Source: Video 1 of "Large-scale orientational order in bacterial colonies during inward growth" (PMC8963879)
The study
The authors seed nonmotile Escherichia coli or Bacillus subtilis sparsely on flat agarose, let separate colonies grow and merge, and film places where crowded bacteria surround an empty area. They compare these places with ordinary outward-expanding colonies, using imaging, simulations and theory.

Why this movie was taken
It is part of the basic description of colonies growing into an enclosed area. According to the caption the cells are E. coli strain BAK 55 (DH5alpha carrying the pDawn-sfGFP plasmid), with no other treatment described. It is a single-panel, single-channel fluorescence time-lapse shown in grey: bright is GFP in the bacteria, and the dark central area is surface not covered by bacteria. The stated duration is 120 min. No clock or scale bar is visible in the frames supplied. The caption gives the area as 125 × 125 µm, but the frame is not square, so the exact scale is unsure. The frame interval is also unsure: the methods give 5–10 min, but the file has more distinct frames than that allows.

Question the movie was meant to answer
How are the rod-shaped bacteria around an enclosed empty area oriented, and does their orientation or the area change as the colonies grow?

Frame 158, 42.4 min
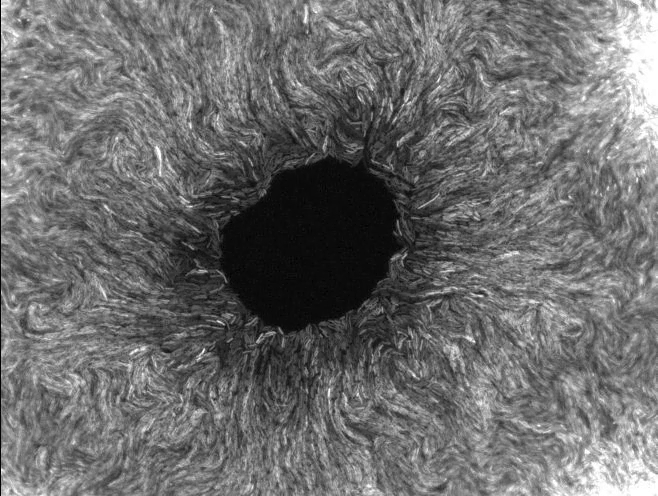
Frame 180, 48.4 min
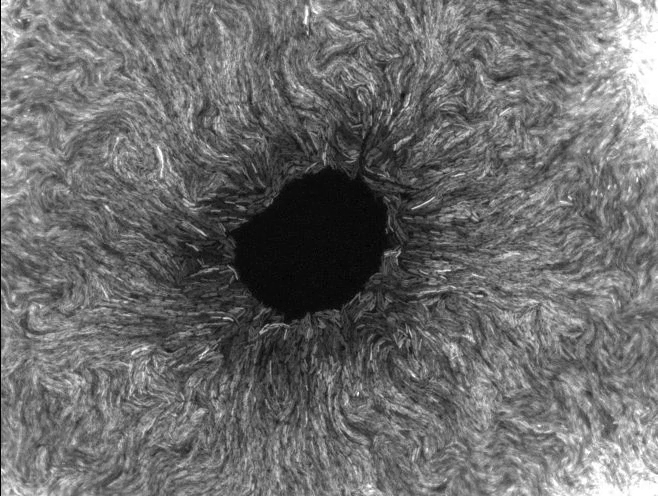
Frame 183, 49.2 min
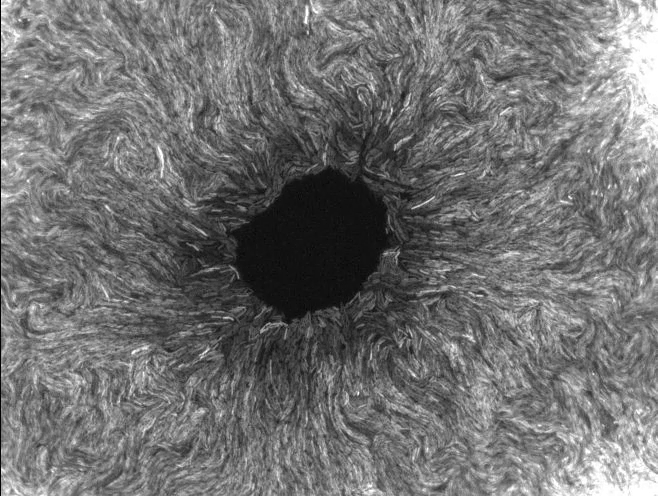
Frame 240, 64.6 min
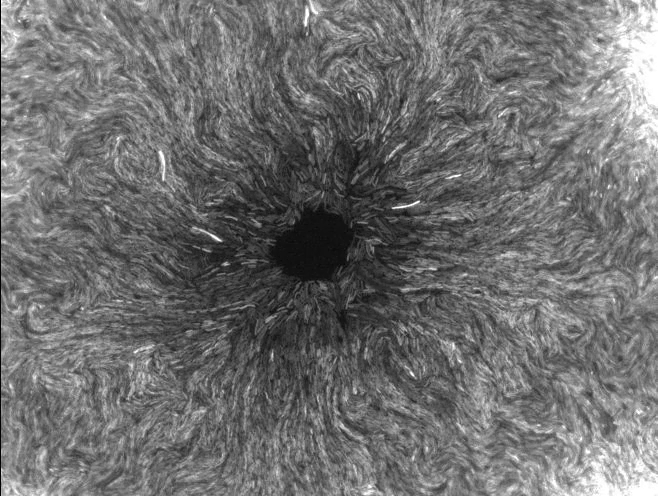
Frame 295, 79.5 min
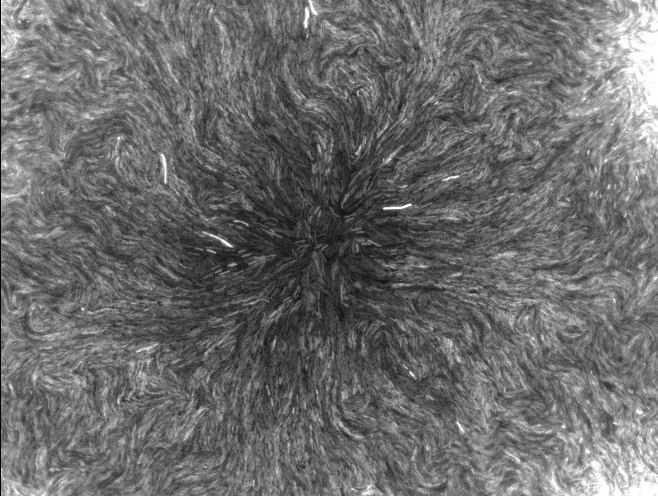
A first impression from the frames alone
Rare cells stand out progressively as long, very bright rods that do not visibly divide. Frames: at 0 min almost no single rod stands out. By 60 min several do, and another at the upper left emerges around 89-92 min. The left and right rods remain traceable for about an hour with little lengthening and no visible division. Knowledge: pDawn is blue-light inducible, so GFP excitation can itself switch on sfGFP, and a cell that stops growing stops diluting stable sfGFP. DH5alpha is recA-deficient, so the usual RecA-dependent SOS filamentation is not the easy explanation. Inference: these may be growth-arrested, light-stressed or high-plasmid cells made visible by lack of dilution. If so, brightness could report slow growth within the crowd, and such rods may be passive inclusions rather than fair tracers of their neighbours.

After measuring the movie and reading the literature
A few crowded bacteria brighten without visibly dividing
In one film, six tracked bacteria became 1.5 to 2.7 times brighter across their width as an empty gap closed and none visibly divided, but at least three of the six lengthened, so simply stopping growth does not explain the brightening and its cause is untested.

The decisive tests are missing: with one colour, one plane and one E. coli film, reporter expression, focus and injury cannot be separated. The clock is also uncertain.

What is seen is that a few rods come to stand out. A strict detector counts 0, 0, 0, 4, 6, 6 and 7 outliers at frames 1, 75, 149, 223, 297, 371 and 446, helped by falling background texture. Of six tracked rods, three (left, right, second right) at least double their cross-section integral in about 25 min at near steady width; the others rise about 1.5 to 2.6-fold with changing width, blooming or an unsteady baseline. None of the six visibly divides, but septa are not resolvable.

Parts of the first description fail. Three of six rods clearly lengthen, by about 18-50%; the upper-left rod is flat and the left rod too noisy. Brightness also falls: a bright rod at frame 1, below detector threshold, fades by frame 150, and a streak is lost between two consecutive images.

The proposed mechanism, lack of dilution in arrested cells, is too weak alone. The crowd expands in-plane by at most 0.44% per min and nearly stops after closure. With unchanged production, 25 min without dilution adds about 11%, or 29% for hourly doubling; the three clearest rods rise by 100% or more. Growth into upper layers is not measured.

By inference the choice is between extra GFP in a few long cells (about 40%) and an optical change (about 35%). For the first: steady width in the right rod, and left and right rods moving with neighbours to within 1.5 px at 40-78 min. For the second: the second right rod lags the crowd by 2-3 px, the right rod departs late, local divergence turns negative, the left rod lights tip-first, and the late upper-left rod narrows from 6.5 to 3.5 px. Blue-light injury is possible (PMC7193368), with no dose reported.

No brightening rods were found in two usable B. subtilis movies, but species and reporter both differ, and in one of them the detector missed visible filaments. The text passages, figures and form I opened do not report the rods; others remain unopened because the call budget is spent. What remains new is a description of six rods in one film, probably ordinary reporter variation or focus.

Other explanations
1. Optical: tilt, change of layer or focus (about 35%). FOR: fading rod; inner-tip-first onset of L; UL2 narrowing; R2 lagging the crowd; negative local divergence; multilayers are bright in the paper (Fig 4c, Fig 4 supp 1). AGAINST: R keeps a 3-3.5 px width while its integral doubles; L and R travel with neighbours at 40-78 min; T brightens and blooms in place. Untested: no z data.
2. Growth arrest with undiluted stable sfGFP, the first reader's idea (about 8% as sole cause). AGAINST: crowd in-plane expansion is at most 0.0044/min, so with steady production 25 min without dilution adds about 11%, or about 29% even for hourly doubling; R, L and R2 at least double in about 25 min. The expansion comparison is independent of the clock but ignores growth into upper layers. 3 of 6 rods lengthen; after 78 min R gains 12% and R2 9%. FOR: 0 of 6 divide; UL is flat from 46 min, T from about 78 min; R lengthens about 6% (46-63 min), less than the local axial stretch (0.011/min at 40-61 min), though that stretch is not a growth rate.
3. Light stress or dying cells (about 12%). FOR: blue excitation arrests E. coli (PMC7193368); abrupt loss of the streak resembles lysis, 1 event. AGAINST: lengthening rods; dose and viability unknown; streak lies by a multilayer and may have left the plane.
4. Display scaling, drift, splice (about 5%). AGAINST: checks. Falling texture does inflate detector counts.

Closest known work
Nearest opened: PMC7193368 (passages): blue/violet excitation stops growth of E. coli and B. subtilis. Same: blue-lit bacteria with altered growth. Differs: most cells respond, no rare brightening rods, no crowded colony. What is left as new is only the description: six rods in one colony film.
Not opened, abstract openings only: PMC2377270, GFP diluted by E. coli division; same dilution logic, but retention rather than a rise. PMC6359759, heterogeneous GFP production in E. coli from a bistable lac vector; differs in system and culture. PMC6411370, E. coli colony mechanics on hard agar; relevant to layering only.
Searches on pDawn variability and recA filamentation gave no match; the search was thin, so absence is weak evidence.

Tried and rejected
Drift or splice: rejected. First tracker jumped between objects, so lengths were re-measured along each rod; tracks of L, R and R2 before about 38-46 min are not trusted. A relative-contrast detector caught gap-edge cells; a stricter one was used for counts, and it misses visible filaments in Fig 5 video 2. "Not fair tracers": not supported for L and R at 40-78 min, but R2 does lag, so it is not rejected in general.

